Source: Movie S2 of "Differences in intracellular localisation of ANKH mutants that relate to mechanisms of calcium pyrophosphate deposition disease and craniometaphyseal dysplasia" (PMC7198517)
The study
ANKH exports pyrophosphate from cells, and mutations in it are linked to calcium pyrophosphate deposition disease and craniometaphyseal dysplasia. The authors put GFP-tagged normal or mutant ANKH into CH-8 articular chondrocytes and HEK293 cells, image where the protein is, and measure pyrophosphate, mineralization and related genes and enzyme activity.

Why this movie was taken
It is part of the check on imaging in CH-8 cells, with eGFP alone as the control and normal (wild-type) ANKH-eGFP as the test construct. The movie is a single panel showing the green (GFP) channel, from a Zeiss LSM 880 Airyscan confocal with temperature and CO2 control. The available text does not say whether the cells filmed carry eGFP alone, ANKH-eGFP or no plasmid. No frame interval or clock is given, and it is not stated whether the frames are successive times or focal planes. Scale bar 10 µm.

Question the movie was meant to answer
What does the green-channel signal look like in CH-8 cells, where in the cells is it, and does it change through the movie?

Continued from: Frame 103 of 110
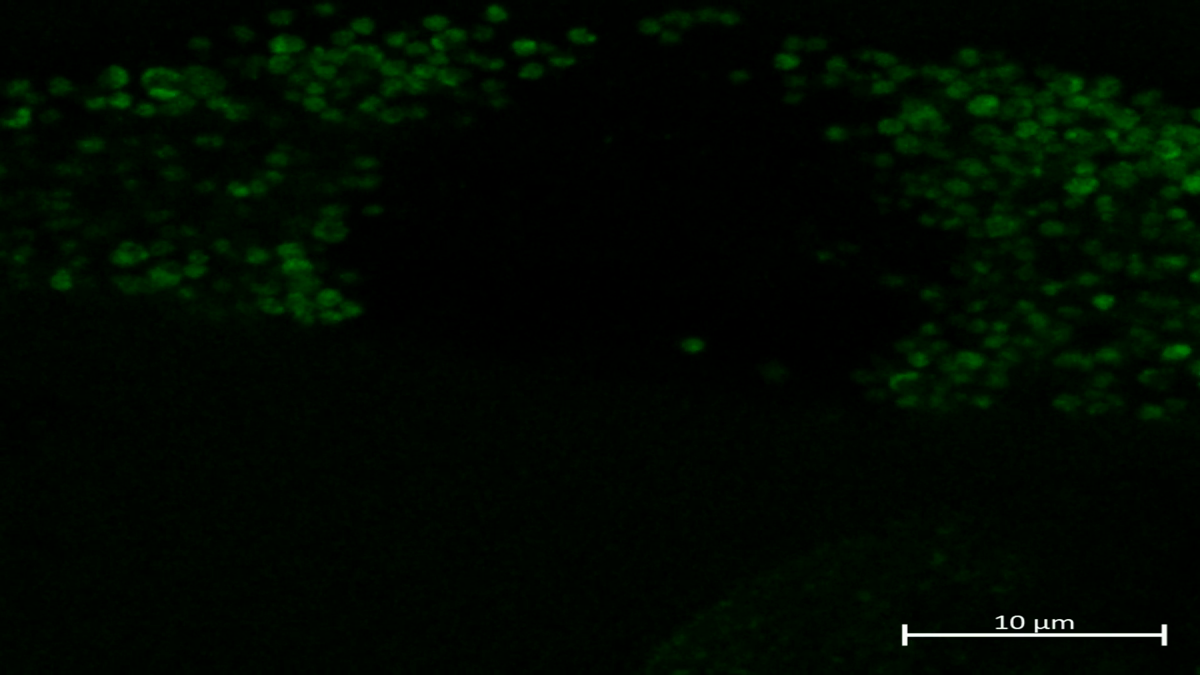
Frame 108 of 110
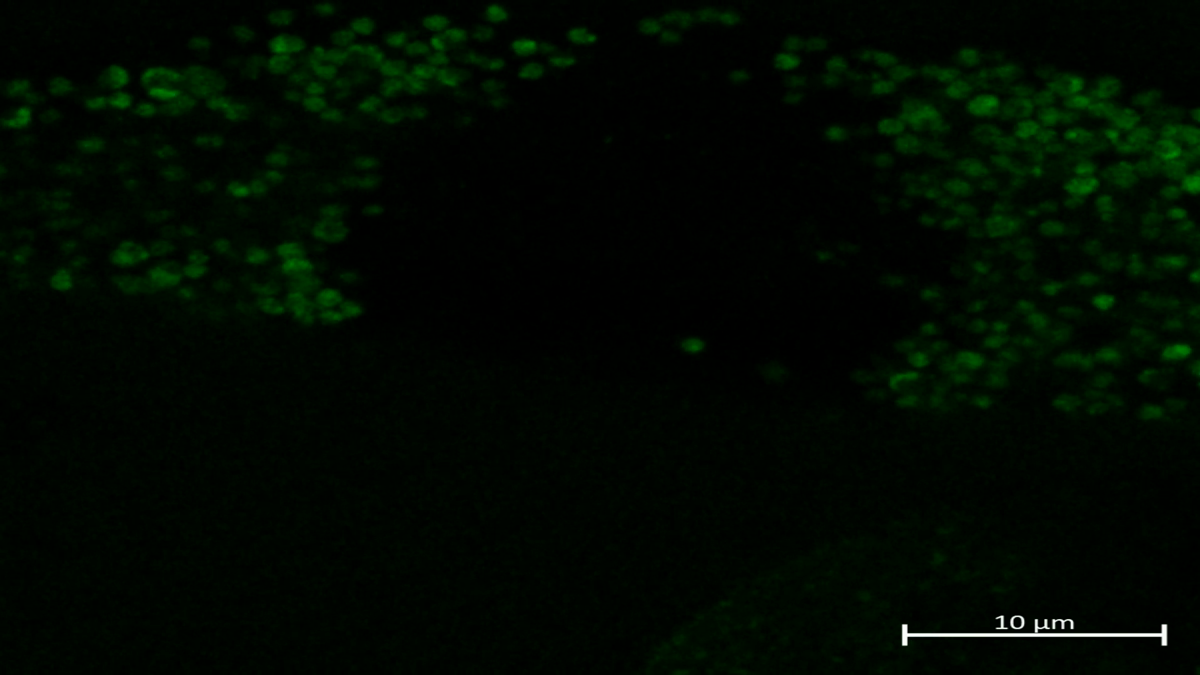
The fluorescent bodies did not visibly change over this interval. The bright arrival at the outer edge of the crowded cytoplasm, the compact body near the cell's lower edge, the larger body with its arc, the single body at the nuclear border and the neighbouring cell's faint puncta all keep their positions, outlines and brightness. As these organelles shifted unevenly at each earlier step between recorded images, this is probably the last image held again rather than a halt in their movement.

The interval therefore adds nothing on whether the bright arrival is being carried inward by motors or was only jostled, or whether the clump that became compact has fused or is merely packed or overlapping. The signal remains in discrete cytoplasmic bodies, with the nucleus dark and no continuous plasma-membrane outline. That argues against mainly soluble eGFP and fits autofluorescent lysosome-like organelles, with or without ANKH-eGFP in them; the construct and compartment remain unidentified.

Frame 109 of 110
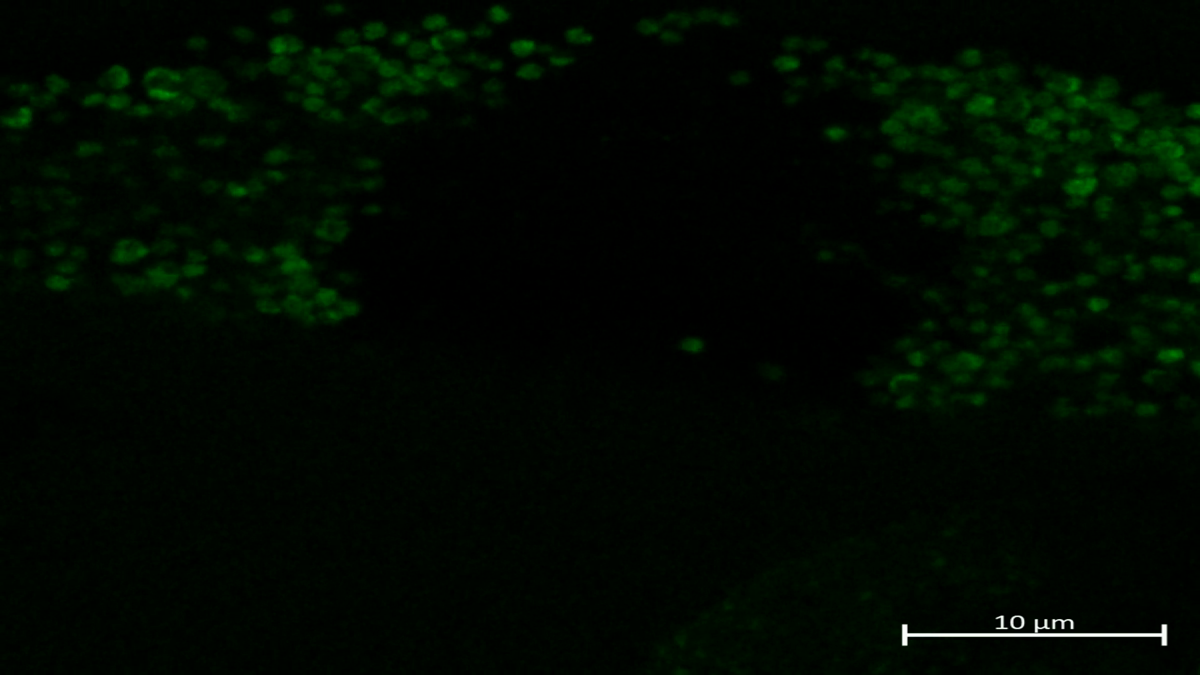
The fluorescent bodies take one more small, uneven step as a new image arrives. The bright arrival at the outer edge moves about 0.35 µm further inward and dims only slightly, but a body roughly 4 µm away, probably the earlier traveller, shifts by nearly the same amount in the same direction. Motor-driven delivery therefore looks less certain: this step could be local cytoplasmic flow or rearrangement carrying neighbours together. It is not whole-cell drift, because bodies closer to the nucleus and the single one at its border barely move.

The compact body near the cell's lower edge now has a fainter extension on one side. That favours closely packed or overlapping vesicles over completed fusion, though focus could contribute. The larger body beside it keeps the arc it has carried since the start.

Across the nucleus, bodies shift up to about 0.3 µm, and one bright cluster at the nuclear edge loses contrast, as focus change or bleaching could produce. The signal remains vesicular to the end, with no visible transfer to the nucleus or plasma membrane.

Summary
ANKH supports pyrophosphate release from cells, in HEK293 cells by exporting ATP that is then split [PMC7371198], and the normal mouse protein has been found at the plasma membrane, ER, Golgi and lysosomes [PMC6200807]. Where it sits in chondrocytes therefore matters. No clock is given, so times here are frame numbers; new images arrive every six frames, 19 in all.

From frame 1 to 109, one cell keeps its signal in hundreds of separate bodies about 1 µm across, packed on either side of a dark, probable nucleus. Some have bright rims. At each new image the bodies move unequally, typically by 0.1-0.2 µm and a minority by several tenths, as expected of organelles confined by crowding or tethers. The isolated pair drifts about 1.2 µm, mostly by frame 67; the neighbouring cell shifts by a similar distance in another direction, so the cells themselves are moving slightly, not just the stage. One body probably travelled about 3 µm toward the nucleus (frames 61-79) and then slowed, suggesting motor transport. No fusion or fission is established. Signal above background falls smoothly to about a third in the main cell and a quarter in its neighbour, while sharpness holds, so bleaching is the main cause.

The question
The movie answers partly. The GFP-channel signal is vesicular: discrete, often rimmed cytoplasmic bodies in one cell and faint, finer puncta in its neighbour, with a dark nuclear region and no continuous plasma-membrane outline (frames 1, 31, 67, 90, 109). It changes through small rearrangements (frames 13, 25, 43, 85, 103), a probable inward run (61-79) and steady bleaching, but does not redistribute to the nucleus or plasma membrane. Sideways, unequal movement favours successive times over focal planes. The authors describe this movie as showing autofluorescence and large punctate structures that mask both eGFP and ANKH-eGFP. The pattern agrees: it lacks the diffuse filling expected of free eGFP and the cell-surface signal that their Supplementary Movie S1 shows. Autofluorescent, lysosome-like organelles are the leading reading, so the movie cannot locate ANKH in these cells. It cannot identify construct or compartment, or exclude some ANKH-eGFP or aggregated eGFP within the bodies.

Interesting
First, some bodies have rims and paler centres, and one larger body keeps a bright arc on one side from frame 1 to 109, unchanged relative to its neighbours. The fluorescent material could lie at the membrane of enlarged lysosomes, or a smaller bright body could be pressed against a dim one. Confidence in the lasting asymmetry is high, in its cause low. In microglia, most of the cells' lipofuscin-like autofluorescence sits in lysosomes and can be bleached [PMC10624656], so bleaching here does not prove GFP. Untransfected controls, spectral or lifetime imaging and LAMP1 staining would test it.

Second, unusually bright bodies appear at the scanned edge (frames 61, 67, 91), and one probably moves inward. It arrives about as bright as isolated bodies were at frame 1, as if delivered from unscanned, unbleached cytoplasm, possibly by dynein. It then dims faster than bleaching alone explains, so depth probably changed too. Confidence in the movement is moderate, in dynein low. Faster volumetric tracking, with nocodazole or dynein inhibition and local photobleaching, would test it.

Third, the two cells differ strongly in body size and brightness from frame 1, yet bleach along similar courses. They may differ in how much autofluorescent material they store, as with age or lysosomal load, or in expression. Confidence in the difference is high, in its cause low. Z-stacks of untransfected cells and of cells with graded expression would separate these.

